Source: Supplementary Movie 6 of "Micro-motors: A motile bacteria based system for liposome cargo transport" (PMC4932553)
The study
The authors mix E. coli (strain RP437) with liposomes of several sizes whose membranes contain gangliosides (glycolipids), and use FRET and motility tracking to study how the bacteria and liposomes interact.

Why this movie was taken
It is the microscopy test of how close the smallest liposomes (SUVs, about 100–200 nm) are to the bacterial surface. Bacteria are labelled with FITC (green, the FRET donor); SUVs carry rhodamine-PE (red, the acceptor). FRET needs donor and acceptor to be within about 10 nm. In this acceptor-photobleaching method, a high-intensity 561 nm laser is used to bleach rhodamine after about 10 s of imaging at normal laser intensity, while FITC emission (excited at 488 nm, read at about 518 nm) is recorded before and after. Confocal microscope, 63x oil objective. The two panels appear to be the same field: rhodamine on the left, FITC on the right. No clock, scale bar or mark of the bleached areas is seen in the frames supplied; the frame interval is not stated.

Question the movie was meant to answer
Does FITC emission from the bacteria change when rhodamine is bleached, and if so, where and when?

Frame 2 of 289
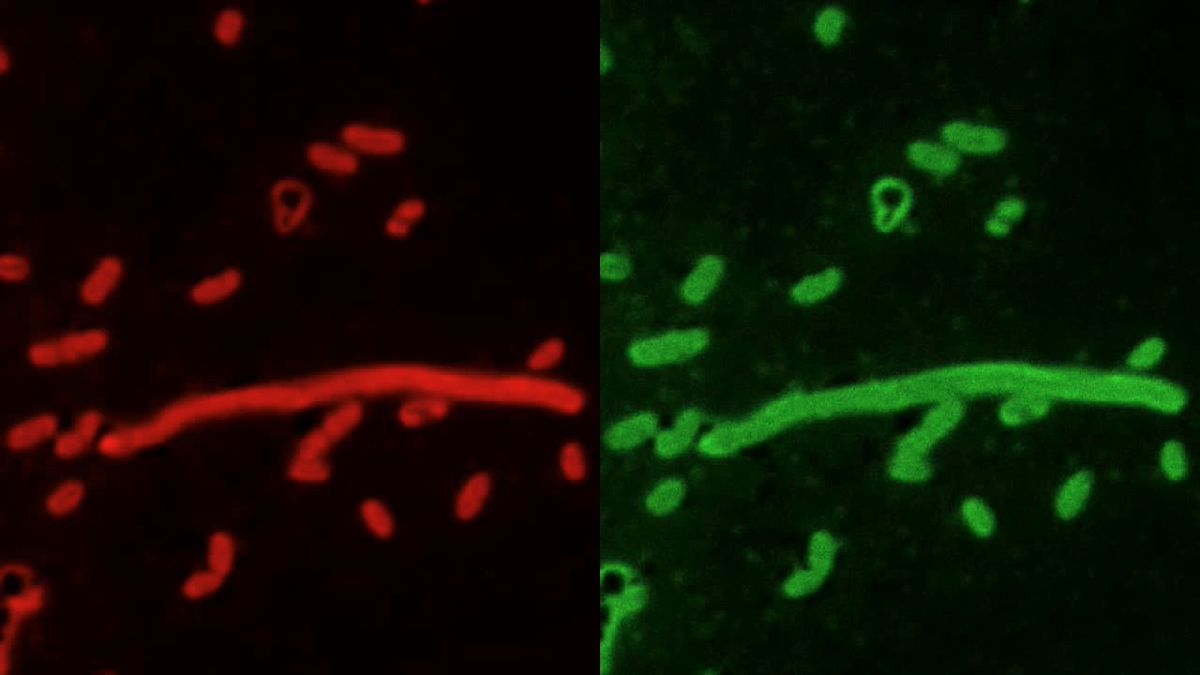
Each E. coli cell is a rod wrapped in an outer membrane whose outer leaflet is mostly lipopolysaccharide, studded with proteins and appendages that could bind gangliosides. FITC, an amine-reactive dye, probably marks mainly proteins of this envelope, though here it appears through most of each cell body, so some may lie deeper. The SUVs bring rhodamine-PE in their bilayers. If the two dyes sit within about 10 nm, excited FITC passes energy to rhodamine and its own emission is quenched; destroying rhodamine should then release that quenching and brighten FITC.

At this starting point the bacteria already carry both dyes: rhodamine follows nearly every FITC-labelled cell, including short rods, joined pairs that may be dividing, and one long filament that has probably grown without dividing. Rhodamine covers cells almost continuously, with little signal between them, which fits dense SUV binding below the resolution limit, or rhodamine-PE transferring or fusing into the envelope; FITC bleed-through could also contribute. A few hollow, ring-like bodies carry both dyes and may be damaged cells or larger vesicles with bound material.

Both dyes are still bright, with no evident bleached patch. Overlap at optical resolution, roughly 200 nm, cannot establish FRET; this is the baseline for the bleaching test.

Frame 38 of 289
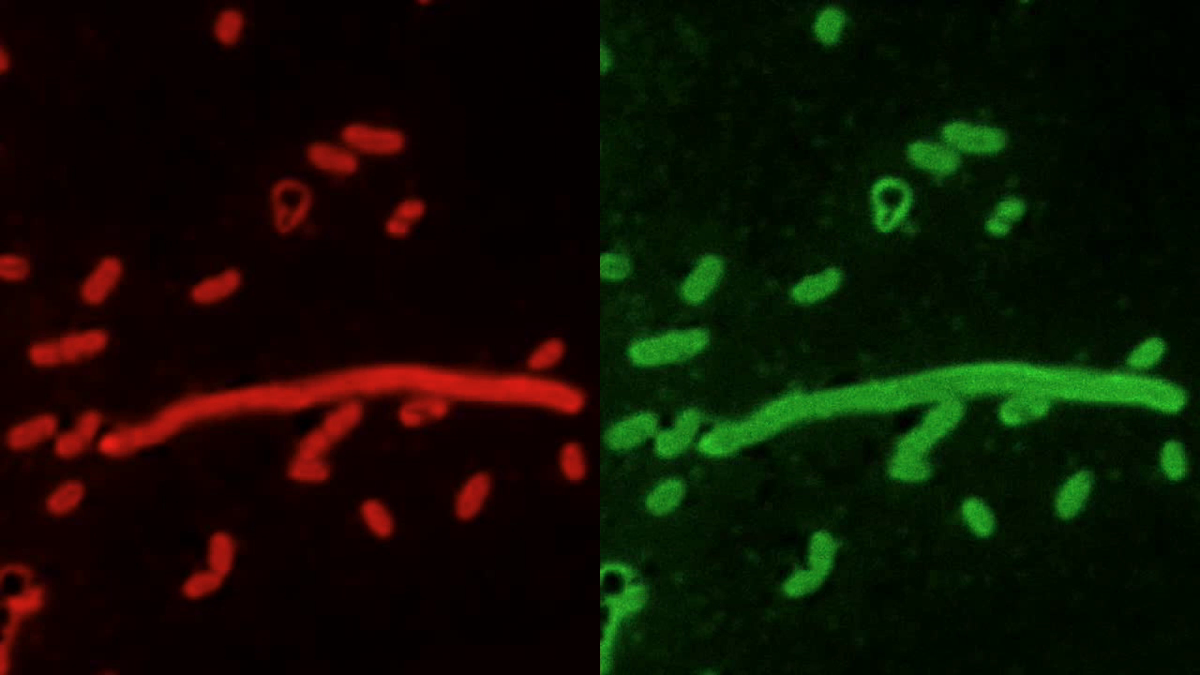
The labelled bacteria have had no chance to change yet: down to the fine grain on each cell, this is the same confocal exposure as frame 2, held on screen. It cannot show whether bound lipid is steady, leaving or accumulating, or whether normal imaging light costs any dye. That needs a second exposure.

What this exposure does hold is the resting pattern of the label. No cell looks smeared, as one swimming during the scan probably would. RP437 is a motile strain, so these cells are probably stuck to the glass or otherwise immobilised, but one exposure cannot prove it.

The two dyes are not simple copies of each other. The hollow body near the paired rods has ordinary FITC on its wall but carries about a quarter to a third less rhodamine for that FITC than the rods do. That makes FITC bleed-through unlikely as the only source of the rhodamine signal, and suggests that lipid loading varies between cells. One pole of the filament is richest in both dyes, about 40% above the stretch beside it in rhodamine and 30% in FITC, so it may simply hold more envelope, or lie better in focus.

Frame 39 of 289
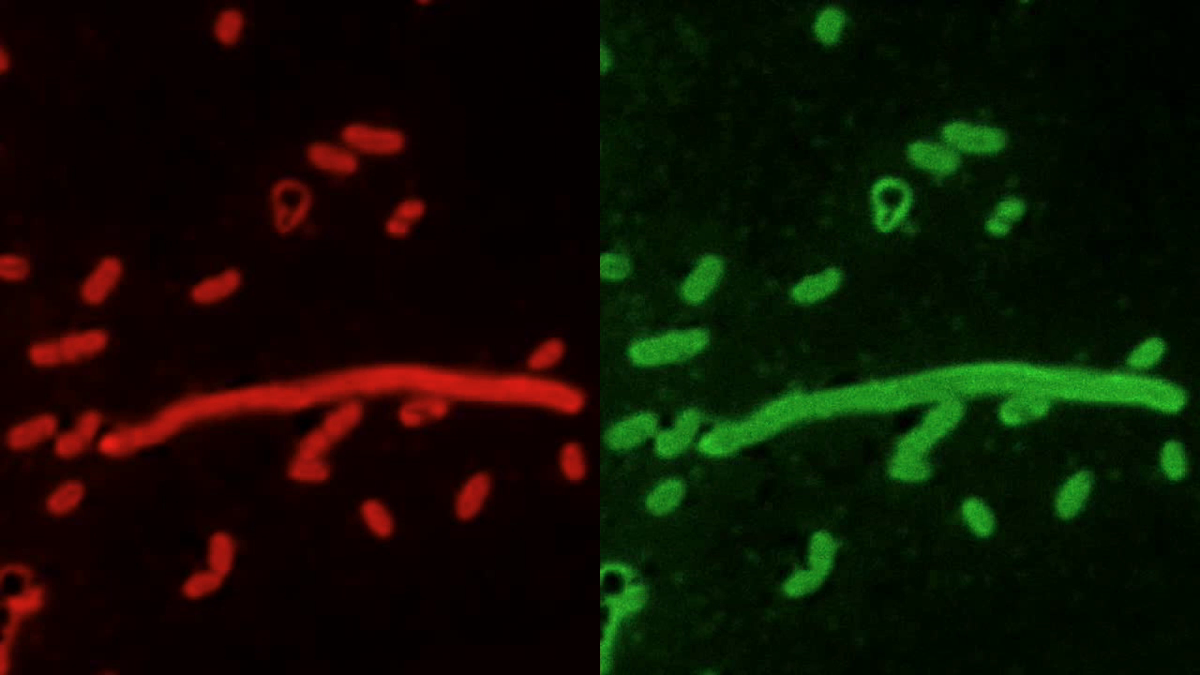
The bacteria are shown here in the same exposure as in the previous frame, so nothing can be said about change. The step cannot test whether rhodamine is stable, whether FITC is steady, or whether lipid moves along an envelope, because no time has passed for the cells between these two frames.

The pattern still frames the test. Rhodamine sits on every FITC-labelled cell, so any energy transfer already dims FITC in this image, and the extent of that quenching stays unknown until rhodamine is removed. The filament's rhodamine-rich pole could be a cluster of bound SUVs, or lipid merged into the outer membrane where there is more of it; only a later exposure can tell a fixed pattern from a moving one.

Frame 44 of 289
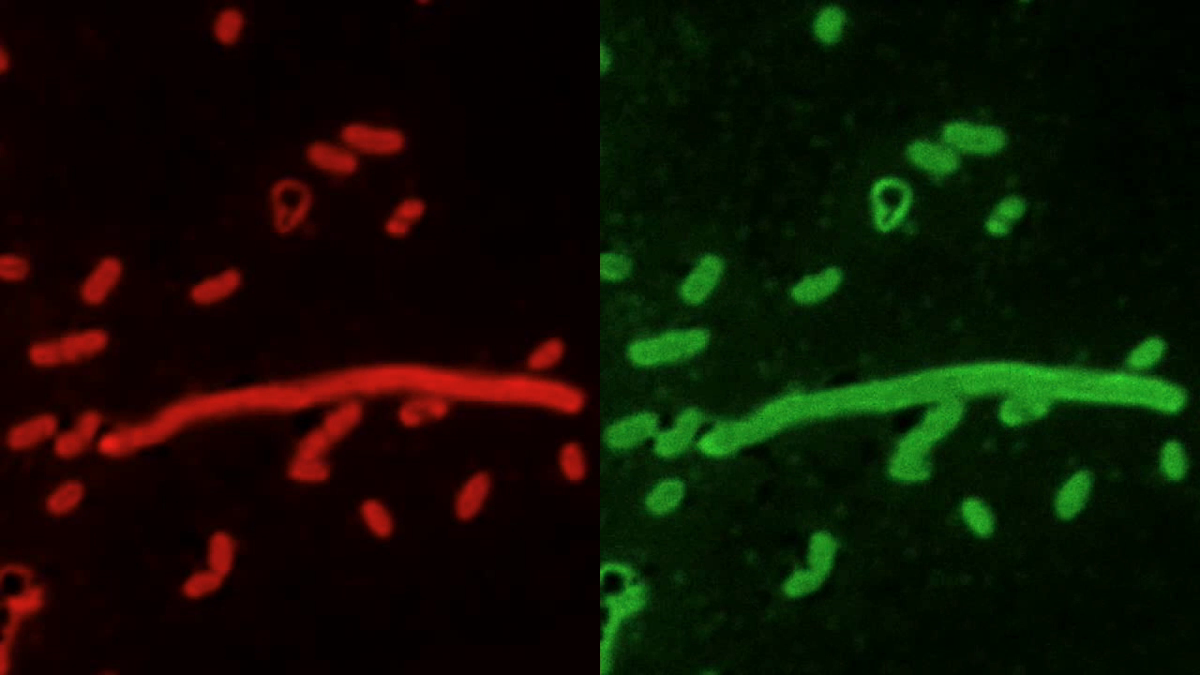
The bacteria and their bound lipid appear here in a second, independent exposure, which gives the first real test of the baseline, and the baseline nearly holds. Rhodamine on the cells is about 1% lower than before and FITC about 1% higher, so almost all the acceptor is intact and any quenching of FITC continues. So small an opposite change could be ordinary imaging light destroying a little rhodamine, or a slight drift in the instrument.

No cell has moved, which strengthens the reading that they are immobilised; each can serve as its own before-and-after control. The lipid pattern repeats too: the filament keeps its rich pole, and the hollow body stays poor in rhodamine for its FITC.

The long rod above the filament's rich pole again shows one shallow dip in rhodamine, about a fifth below the rest, with no matching dip in FITC. Lipid is therefore probably unevenly spread on that cell. The dip lies about a third of the way from one pole and not at midcell, so an ordinary division site is not the obvious explanation.

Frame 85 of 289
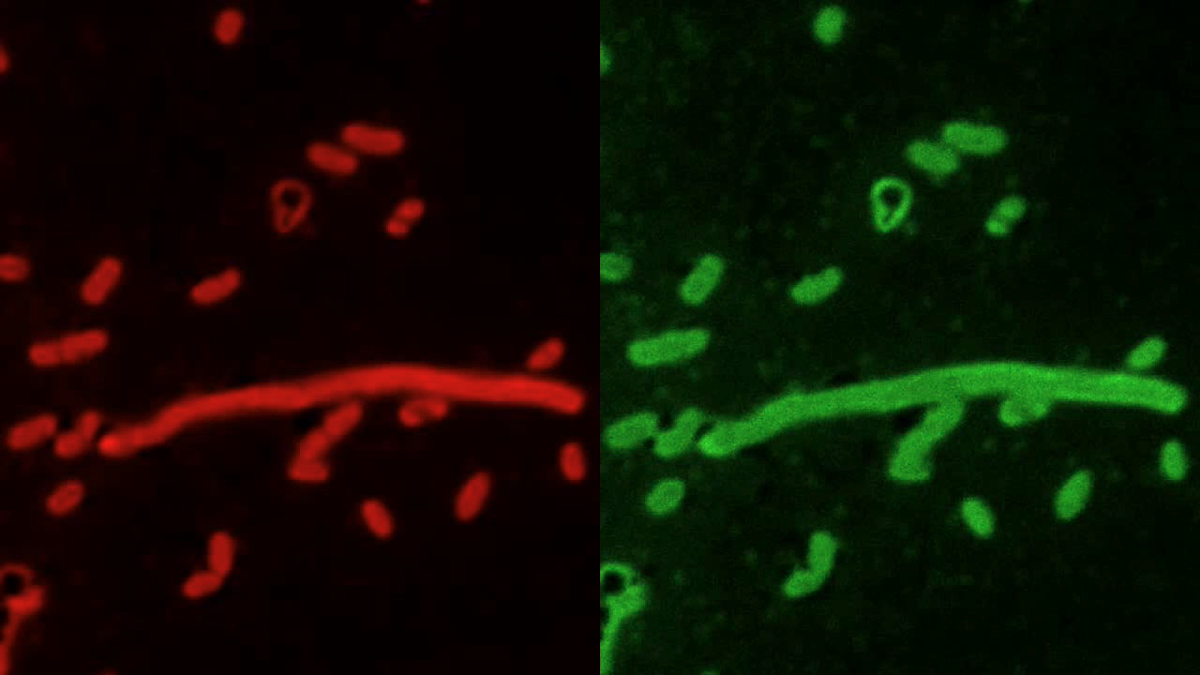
The bacteria are shown in the same exposure as frame 44, still held, so this long run of frames adds no time. Rhodamine still marks every cell, FITC has not been released, and the FRET question is untested. There are only two exposures of baseline so far, and between them the dyes differ by about 1%.

The uneven loading seen in both exposures does limit the possibilities. The filament's rich pole and the hollow body's weak rhodamine look the same in each. Stably attached SUVs would hold such a pattern, but so would lipid that moves and is constantly replaced, or a fixed cell shape that simply presents more envelope at one place. A repeated pattern therefore does not show that the lipid is immobile.

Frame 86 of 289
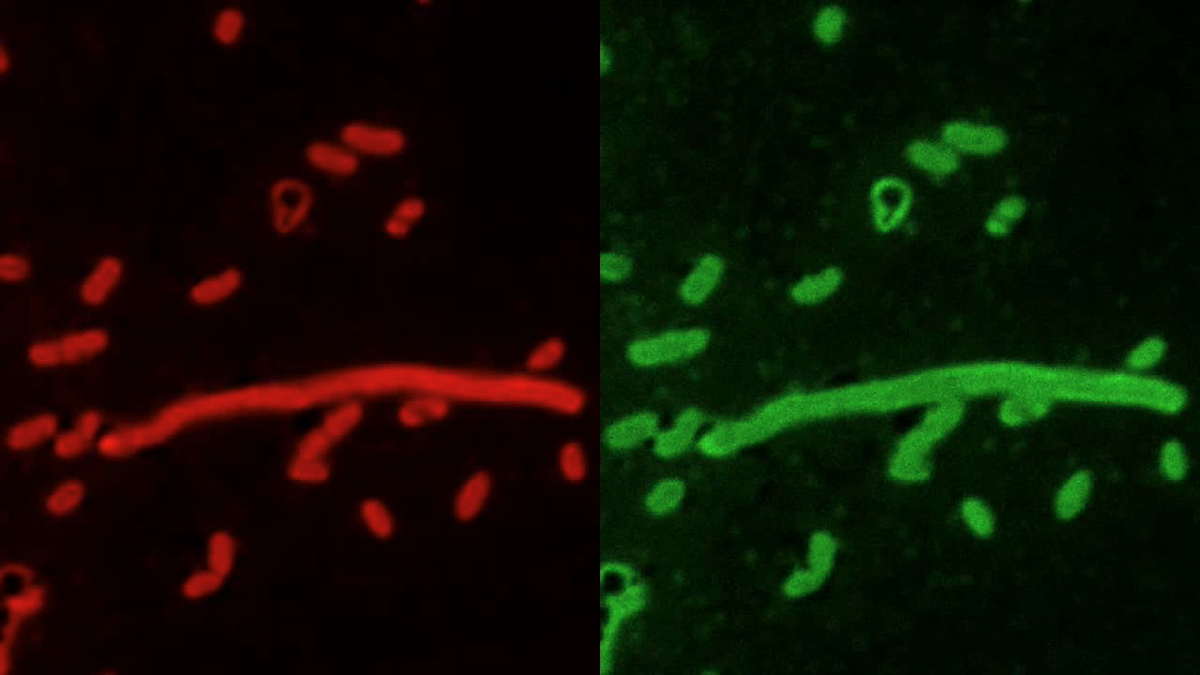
The bacteria appear in the same held exposure as in frame 85, so this step reports no elapsed time. Rhodamine is intact on every cell and any quenching of FITC is still in place; the strong bleaching does not show in this exposure.

Rhodamine fills the whole profile of most rods. Only a few, such as the small cell tucked under the filament, show a brighter rim around a dimmer centre. That rim fits lipid held at the envelope. The filled rods do not rule this out, because a rod is only about a micrometre wide and a confocal section blurs its upper and lower surfaces into the middle. Still, rhodamine lipid inside some cells, or FITC bleed-through, cannot be excluded.

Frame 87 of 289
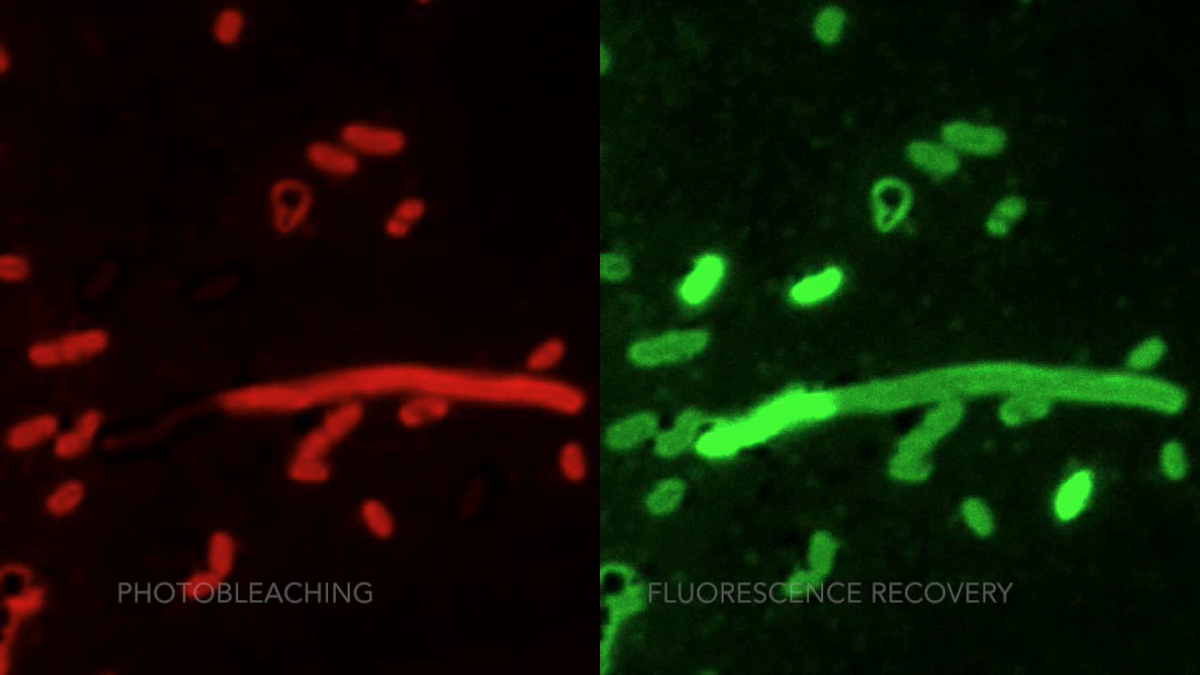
Where rhodamine is destroyed, the bacteria's FITC is released from quenching, which is strong evidence for FRET. Between one exposure and the next, three separate short rods and the filament's formerly rhodamine-rich end lose about 90% of their rhodamine, and exactly these envelopes brighten in FITC. Their bodies at least double and hit the display ceiling; their dimmer margins, which do not clip, rise nearly threefold. Untreated cells change by only 1–2%, with FITC slightly up and rhodamine slightly down. The rod touching the bleached tip shifts a little more, about 5% up in FITC and 3% down in rhodamine, through stray bleaching light or glare from its bright neighbour.

If the display is roughly linear, at least half of the FITC excitations were being lost to rhodamine, which needs acceptor lipid within about 10 nm of much of the FITC. Densely packed or flattened SUVs could supply it, as could rhodamine-PE merged into the outer membrane. Rhodamine converted to a shorter-wavelength emitter is a less likely alternative; bleaching products of this kind are a known source of overestimated FRET (PMC2571114).

The filament's border is fairly sharp, about half a rod's width, and matches in both dyes. Because rhodamine signal collapses while FITC rises, bleed-through can make up only a small part of it.

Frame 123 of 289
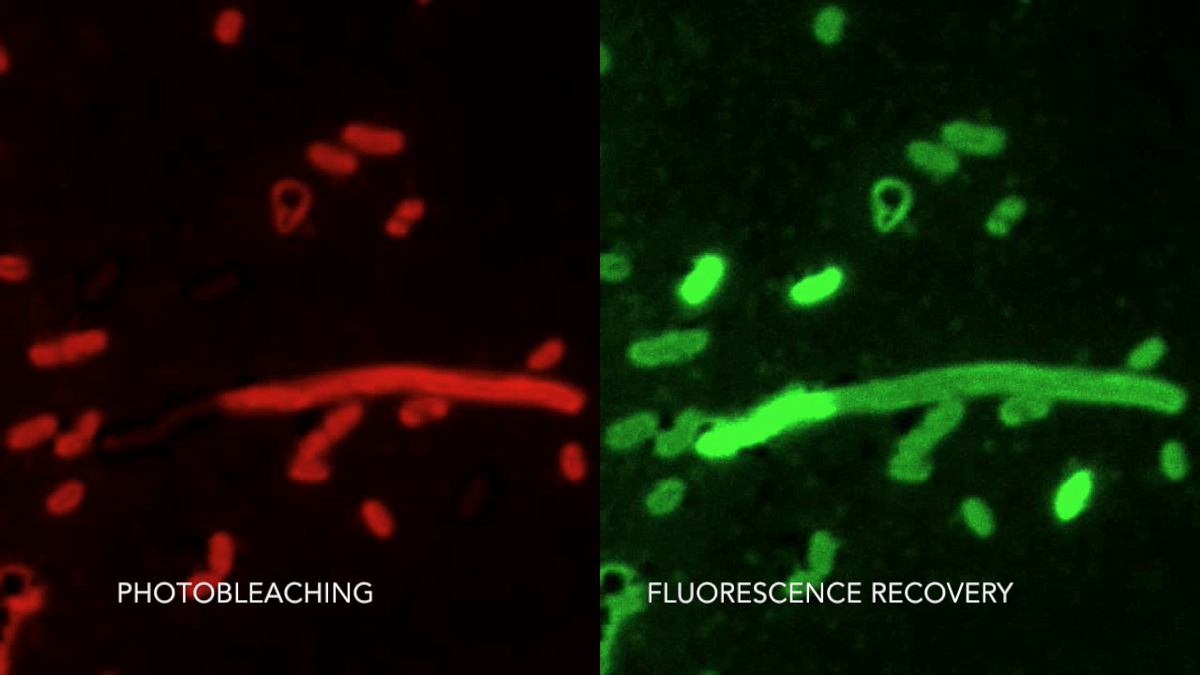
The bleached bacteria are shown in the same exposure as frame 87, held while the captions come up, so this frame cannot yet say whether the release of FITC lasts. The "recovery" in the caption is FITC regaining emission, since rhodamine is what has gone.

Two readings of the rhodamine loss therefore remain open. Chemical destruction would be permanent, whereas a dark state would let rhodamine return and re-quench FITC. The filament sets up a second test, because intact and bleached lipid now sit side by side on one cell: if rhodamine-PE can move along the envelope, the border should soften in later exposures, and if fresh SUVs bind, rhodamine should return along the whole bleached stretch. Neither can be judged from a single image.

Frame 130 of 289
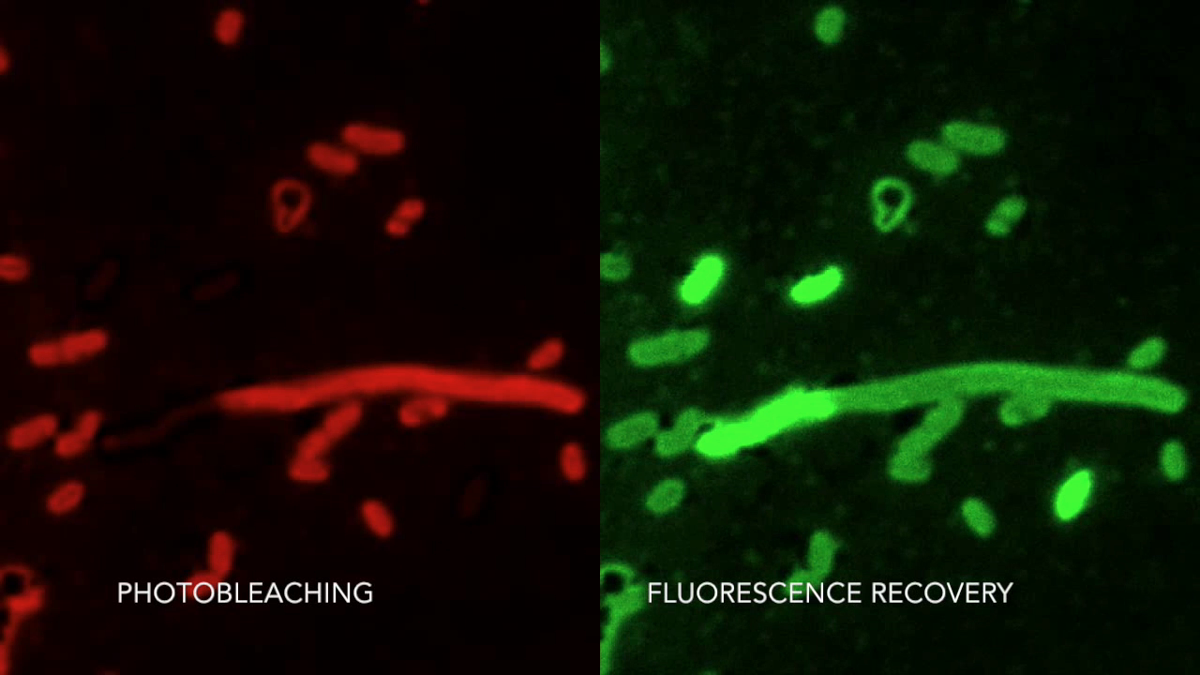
The bleached bacteria stay unquenched in a second, independent post-bleach exposure, so this is the first real evidence that the release lasts. Rhodamine on the three treated rods regains only about 1% of what was lost, and their FITC bodies stay at the display ceiling. The unclipped margins of the treated rods fall by about 3–5%. A trace of rhodamine returning from a dark state, or early FITC bleaching, could explain this; image processing could also contribute. Most of the rhodamine has evidently been chemically destroyed.

The filament's border has neither moved nor widened, so intact rhodamine lipid is not detectably mixing into the bleached stretch between these two exposures. Firmly bound SUVs would behave this way, as would lipid held in a poorly mixing envelope.

Untreated cells continue a slow drift, with rhodamine about 1% lower and FITC about 1% higher than in the last exposure. That is tiny beside the treated cells' change, so the strong release remains confined to places where the acceptor was lost.

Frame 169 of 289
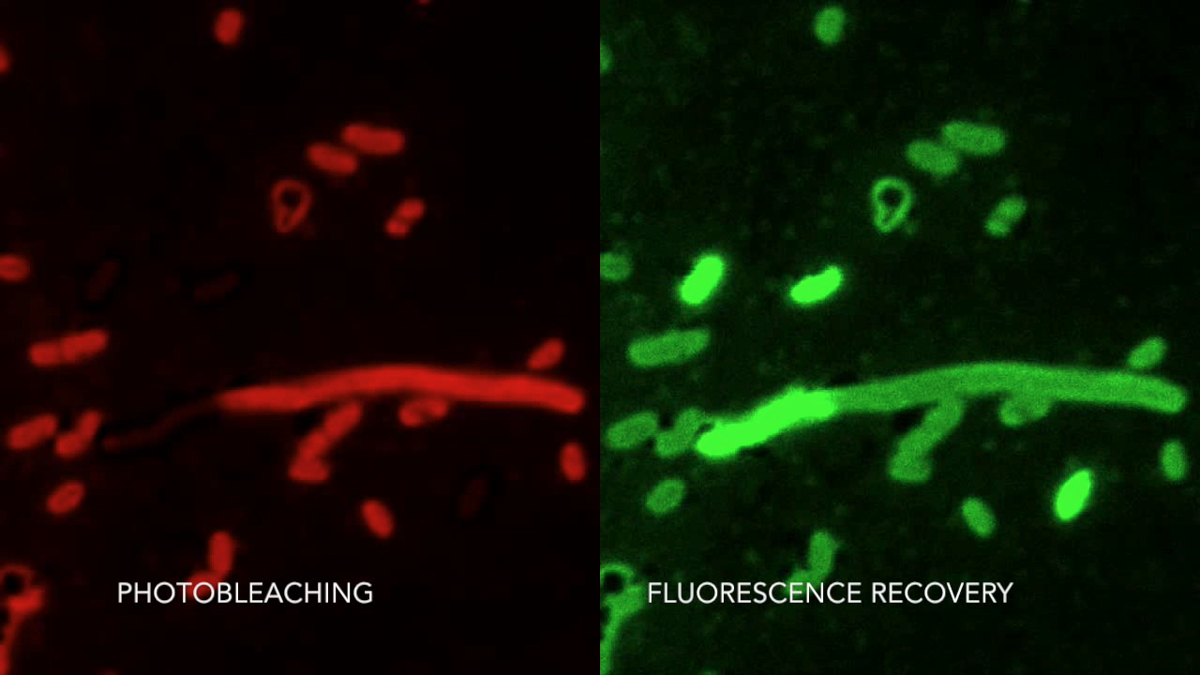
The bacteria appear in the same exposure as frame 130, so the state is unchanged because no new image was taken. It does not lengthen the evidence for lasting acceptor loss or for an unmoving border.

The exposure does weaken the idea that untreated cells are perfectly steady. Against the first image, their rhodamine is about 3% lower and their FITC about 4–5% higher, on cells far from the bleached ones as well as near them. Ordinary imaging light probably bleaches a little rhodamine everywhere and so releases a little FITC, a faint version of the deliberate experiment, though instrument drift is not excluded.

A very faint trace remains in the rhodamine channel on the treated cells. It is probably surviving rhodamine, or bleed-through from FITC. These cells are the brightest in FITC, so such bleed-through must be small and rhodamine on untreated cells is mostly genuine lipid label.

